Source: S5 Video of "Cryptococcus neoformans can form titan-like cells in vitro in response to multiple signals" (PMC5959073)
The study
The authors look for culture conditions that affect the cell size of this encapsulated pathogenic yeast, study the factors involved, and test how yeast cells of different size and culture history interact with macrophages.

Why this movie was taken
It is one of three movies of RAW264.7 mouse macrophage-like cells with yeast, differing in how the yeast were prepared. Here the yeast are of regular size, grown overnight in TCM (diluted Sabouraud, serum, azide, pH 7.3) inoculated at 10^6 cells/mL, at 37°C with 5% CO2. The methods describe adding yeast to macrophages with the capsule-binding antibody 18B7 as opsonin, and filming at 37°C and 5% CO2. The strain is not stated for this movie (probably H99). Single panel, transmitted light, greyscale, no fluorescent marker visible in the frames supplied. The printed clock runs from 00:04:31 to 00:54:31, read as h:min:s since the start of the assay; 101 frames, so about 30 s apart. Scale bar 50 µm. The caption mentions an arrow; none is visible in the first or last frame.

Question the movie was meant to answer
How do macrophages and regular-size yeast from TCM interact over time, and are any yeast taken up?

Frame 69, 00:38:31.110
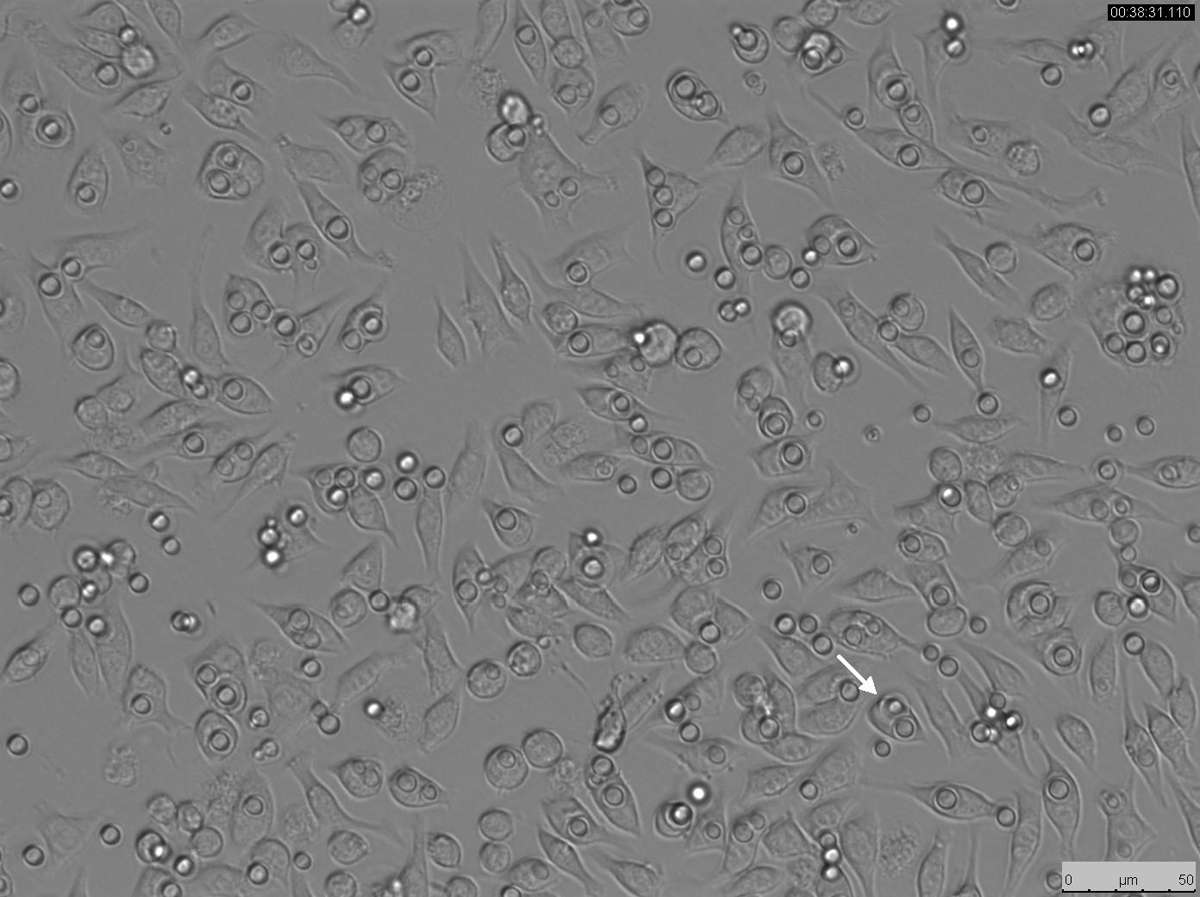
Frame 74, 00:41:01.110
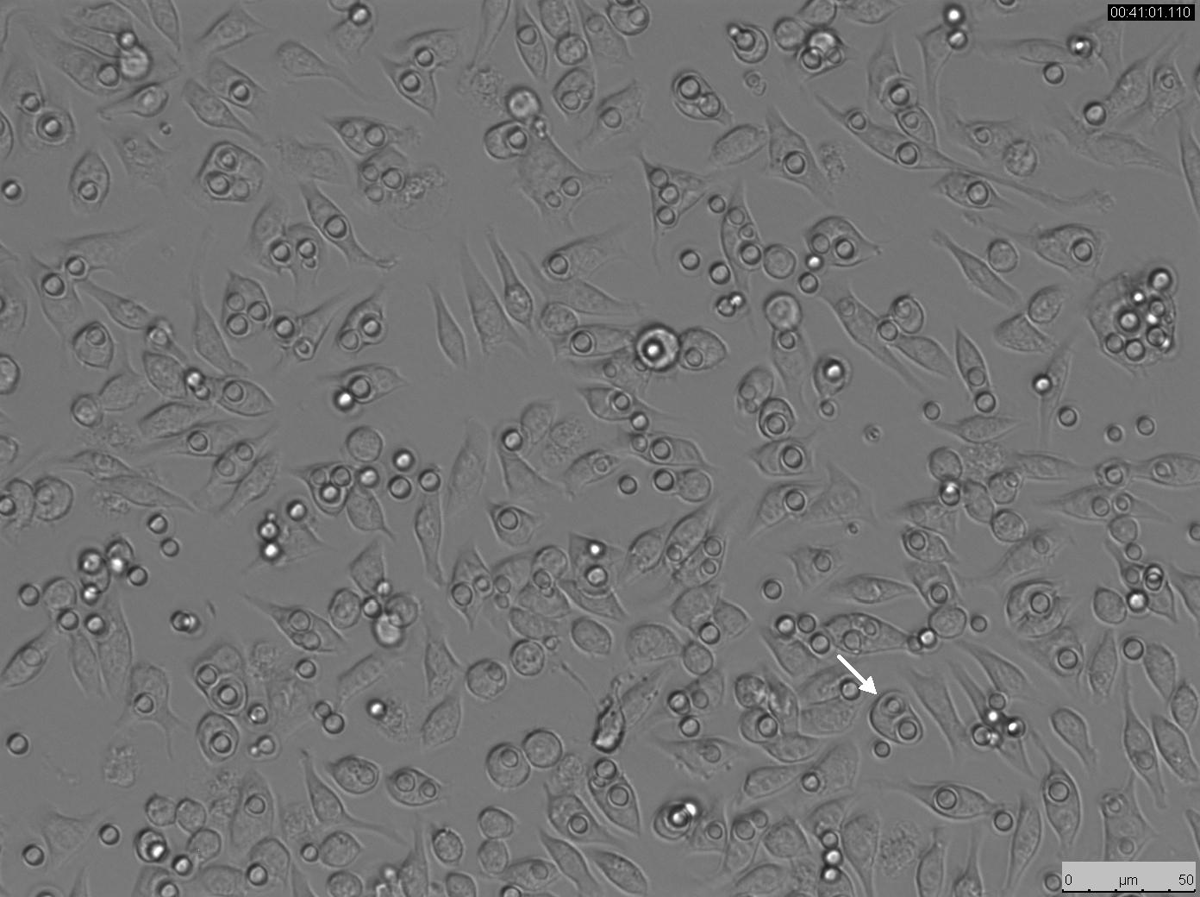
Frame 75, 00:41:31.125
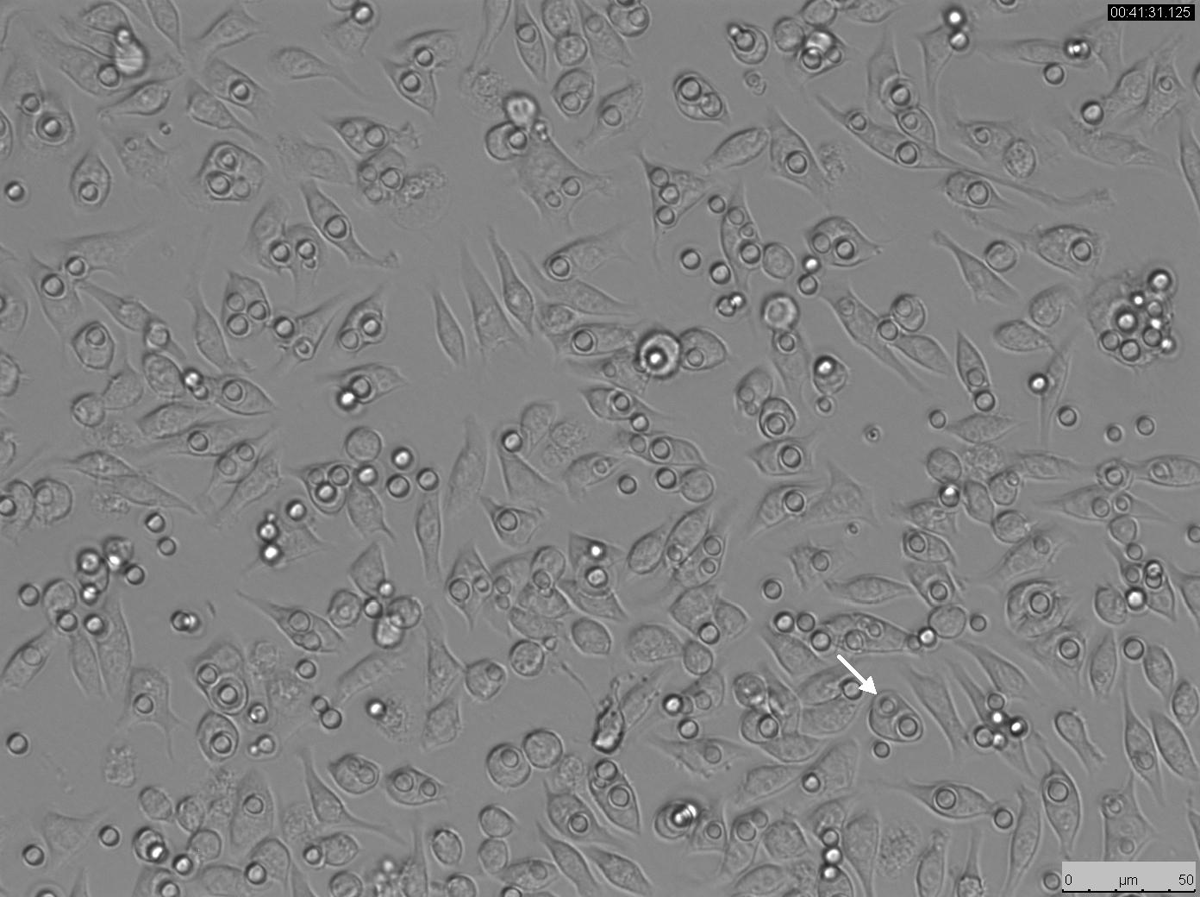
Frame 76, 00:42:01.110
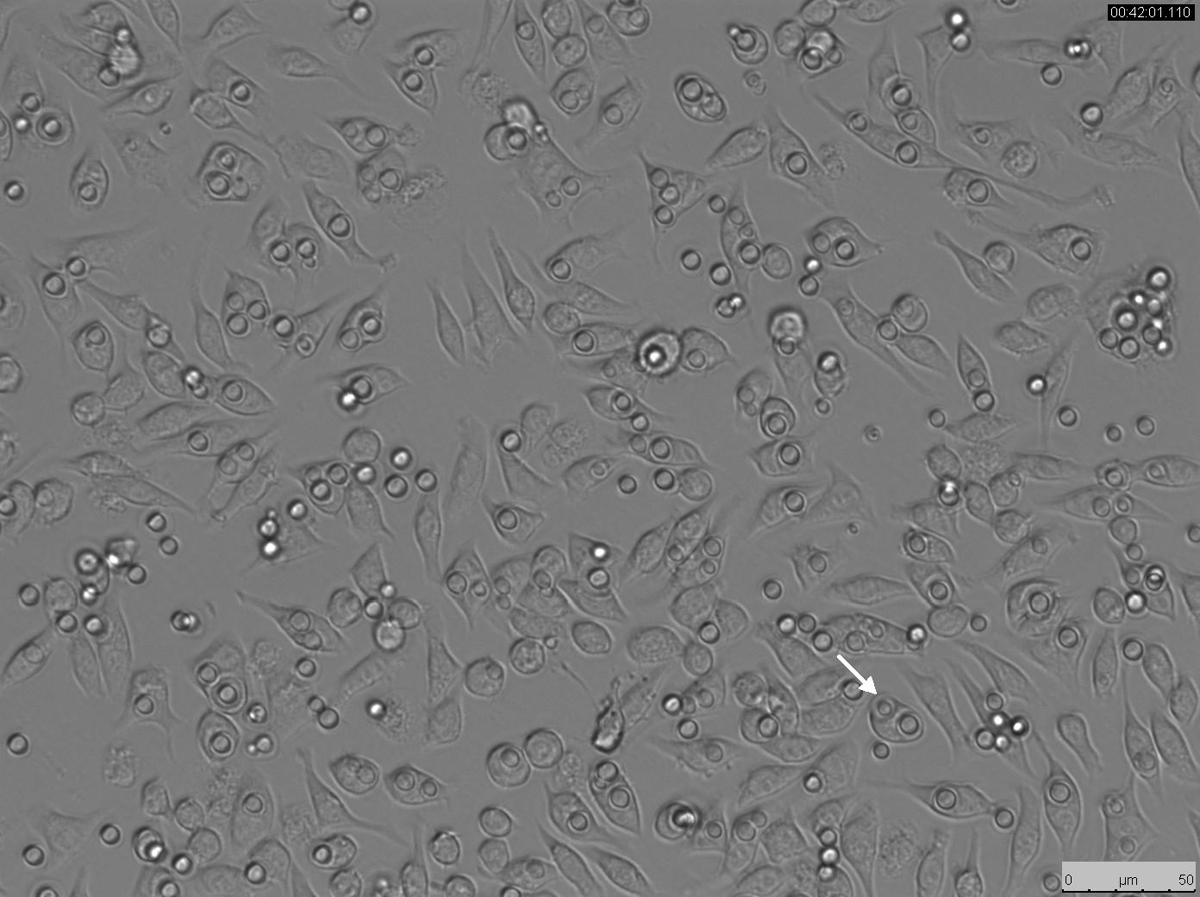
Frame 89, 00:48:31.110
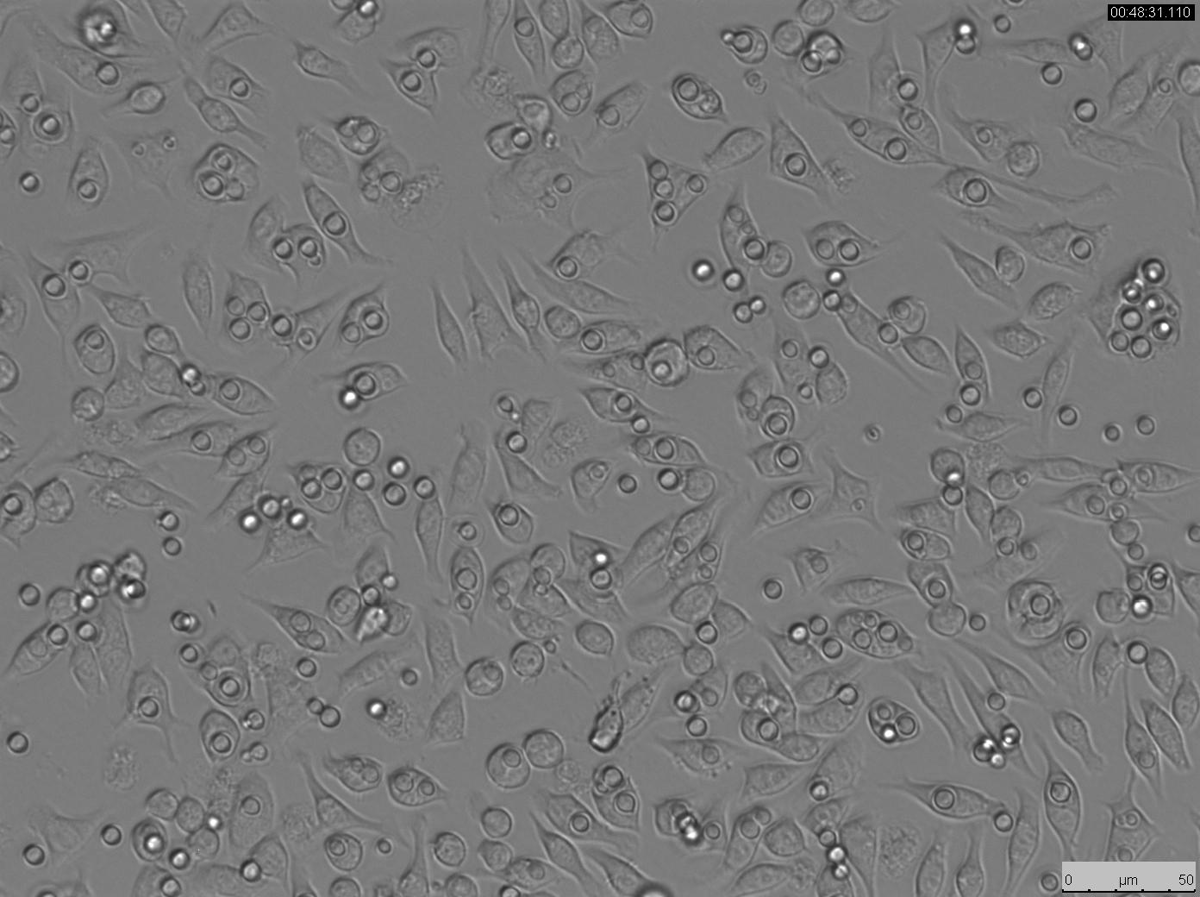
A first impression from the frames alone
A round macrophage with possible cargo lifts off, and a free yeast stands where its lower edge had been. Seen in the close-ups: this cell keeps a ring- or crescent-like internal profile until about frame 72. It changes focus at frames 74-76, becomes a defocused ball shifting away at frames 78-83, and is then gone from that place. A sharp yeast ring is visible at the lower edge of the departing cell around frames 76-83, and it stays there uncovered to the end. The notes do not follow this cell. Inference: the cell may have detached and left a yeast it had held, which would resemble early non-lytic release. Two duller readings are at least as likely: the yeast lay under or against the cell from outside, or it settled there during the detachment. Non-lytic expulsion of Cryptococcus by macrophages is established, usually over hours. An event before 50 min would be early, so a high bar is needed.

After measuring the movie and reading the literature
Macrophage steps off a yeast; no release seen
In one event, a rounded macrophage partly covering a yeast moves off it, but the yeast's body was visible beyond the macrophage's edge from the first frame and ends up within the outline of a flat neighbouring macrophage, so release of swallowed cargo is not shown.

The first reader saw a rounded macrophage lift away and a yeast standing where its edge had been, and asked whether the cell had released cargo. The decisive test, an outside-only stain or z-stack, does not exist here. In this 1 event the departure is real, but release is not supported.

Followed back to the start, the yeast is in plain view. At frames 1-4 its ring lies just below the rounded cell, with centres 28 px apart at frame 1 for radii of about 18 and 8 px. By frame 6 the rounded cell has moved onto it, and they overlap until frame 69. This overlap is the reported internal crescent. At frames 70-71 the cell steps off, at 72 it steps back on, and from 73 it is off again, reaching about 53 px by frame 90. It is not lost: it moves up and right, comes into focus, and contacts another yeast at frames 94-101.

Nor is the yeast left on open ground. A pale flat macrophage lies beneath it from the first frames, and at the end the yeast sits inside that cell's outline. At frame 1 its ring contrast, 0.49, exceeds 9 of 10 enclosed reference yeasts and is near the outside median of 0.525. At frame 101 it is 0.26, matching the enclosed median of 0.255. References were picked by eye and their ranges overlap, and the ring minimum at frame 1 is just above the outside range, so uptake by the flat cell is inferred. Drift, focus and frame repeats do not explain the event.

Three results count against my reading. Yeast and rounded cell moved partly together during overlap (r = 0.57 and 0.79). The yeast looks largely inside the rounded cell's outline at frames 28-58. And S3 Fig shows a thick capsule invisible in bright field, so partial wrapping at frame 1 cannot be excluded. A partial cup explains all three.

A related case in S5, near (515,120), shows a rounded cell moving on and off a yeast that a lower cell is cupping. Limited checks of S6 and S4 gave no clear repeat.

Lateral transfer is the main alternative, at 0.06. Published transfers end similarly, with the donor moving away, and occur with 18B7 in about 2% of infected macrophages, but begin with a yeast enclosed in the donor. Release is reported hours after ingestion. The source passages and figures seen report uptake and capsule, not release or transfer. Ordinary contact between neighbours suffices; interest is low.

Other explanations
1. Early non-lytic release from the rounded cell: about 0.03. For: overlap at 6-69, coupled motion. Against: ring beyond the cell edge at frames 1-4, the step back on at frame 72, yeast never free on open ground, clock under 40 min when the cell first steps off.
2. Lateral transfer from the rounded to the flat macrophage: about 0.06. For: geometry, and the yeast ends inside the flat cell's outline. Against: enclosure in the rounded cell is never shown, and the flat cell lies at the yeast from the start.
3. Yeast already inside the flat cell at frame 1, the rounded cell only passing over: about 0.15, counted within the 0.85. For: ring minimum 0.70-0.74 at frames 1-4 is just above the outside range. Against: contrast 0.49 at frame 1 exceeds 9 of 10 enclosed yeasts in that frame, and is near the outside median.
4. Yeast settled during detachment: about 0.01. It is traced in place to frame 1.
5. A different yeast was meant, at about (818,420) below the neighbouring oval cell: a separate particle present by frame 66; it does not change the verdict.
The remaining few per cent is left to readings not listed.

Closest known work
Nearest, PMC1976318 (opened): lateral transfer of Cryptococcus between macrophages, after which the donor moves away. Same: two touching macrophages, one leaves, the yeast remains with the other. Differs: there the yeast is first inside the donor, and transfer comes at about 115-160 min of filming; here enclosure by the departing cell is not shown. Nothing is left as demonstrably new.
PMC1988836 (opened): cell-to-cell transfer with 18B7 in about 2% of infected macrophages, filmed after 60 min of phagocytosis. Same opsonin; same difference.
PMC9302974 (opened): transfer as exocytosis followed by uptake; exocytosis occurs hours after ingestion, and no extracellular yeast was found at 2 h.
PMC2920849 (opened): expulsion by phagosome fusion with the plasma membrane, after a 2 h loading step.
PMC7046190, PMC10019626 (search listings only, not opened): vomocytosis.
PMC13117700 (search listing only, not opened): membrane extension and backtracking on opsonized microneedles, a possible relative of the on/off stepping.

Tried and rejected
Automatic yeast detection over the whole field was too permissive (1866 hits) and was dropped for hand-picked references (not blinded). The same fixed reference positions at frame 3 were unreliable for outside yeasts because some had moved (ring minimum up to 0.99), so frame 1 is used. Drift, focus steps and repeated frames were rejected as causes. Arrival of the yeast during detachment was rejected by backward tracking and by eye. Surveys of S5, S6 and S4 gave one related on/off case, in S5. Searches for two macrophages contesting one target, or abandoned phagocytosis, gave no match in titles and openings.

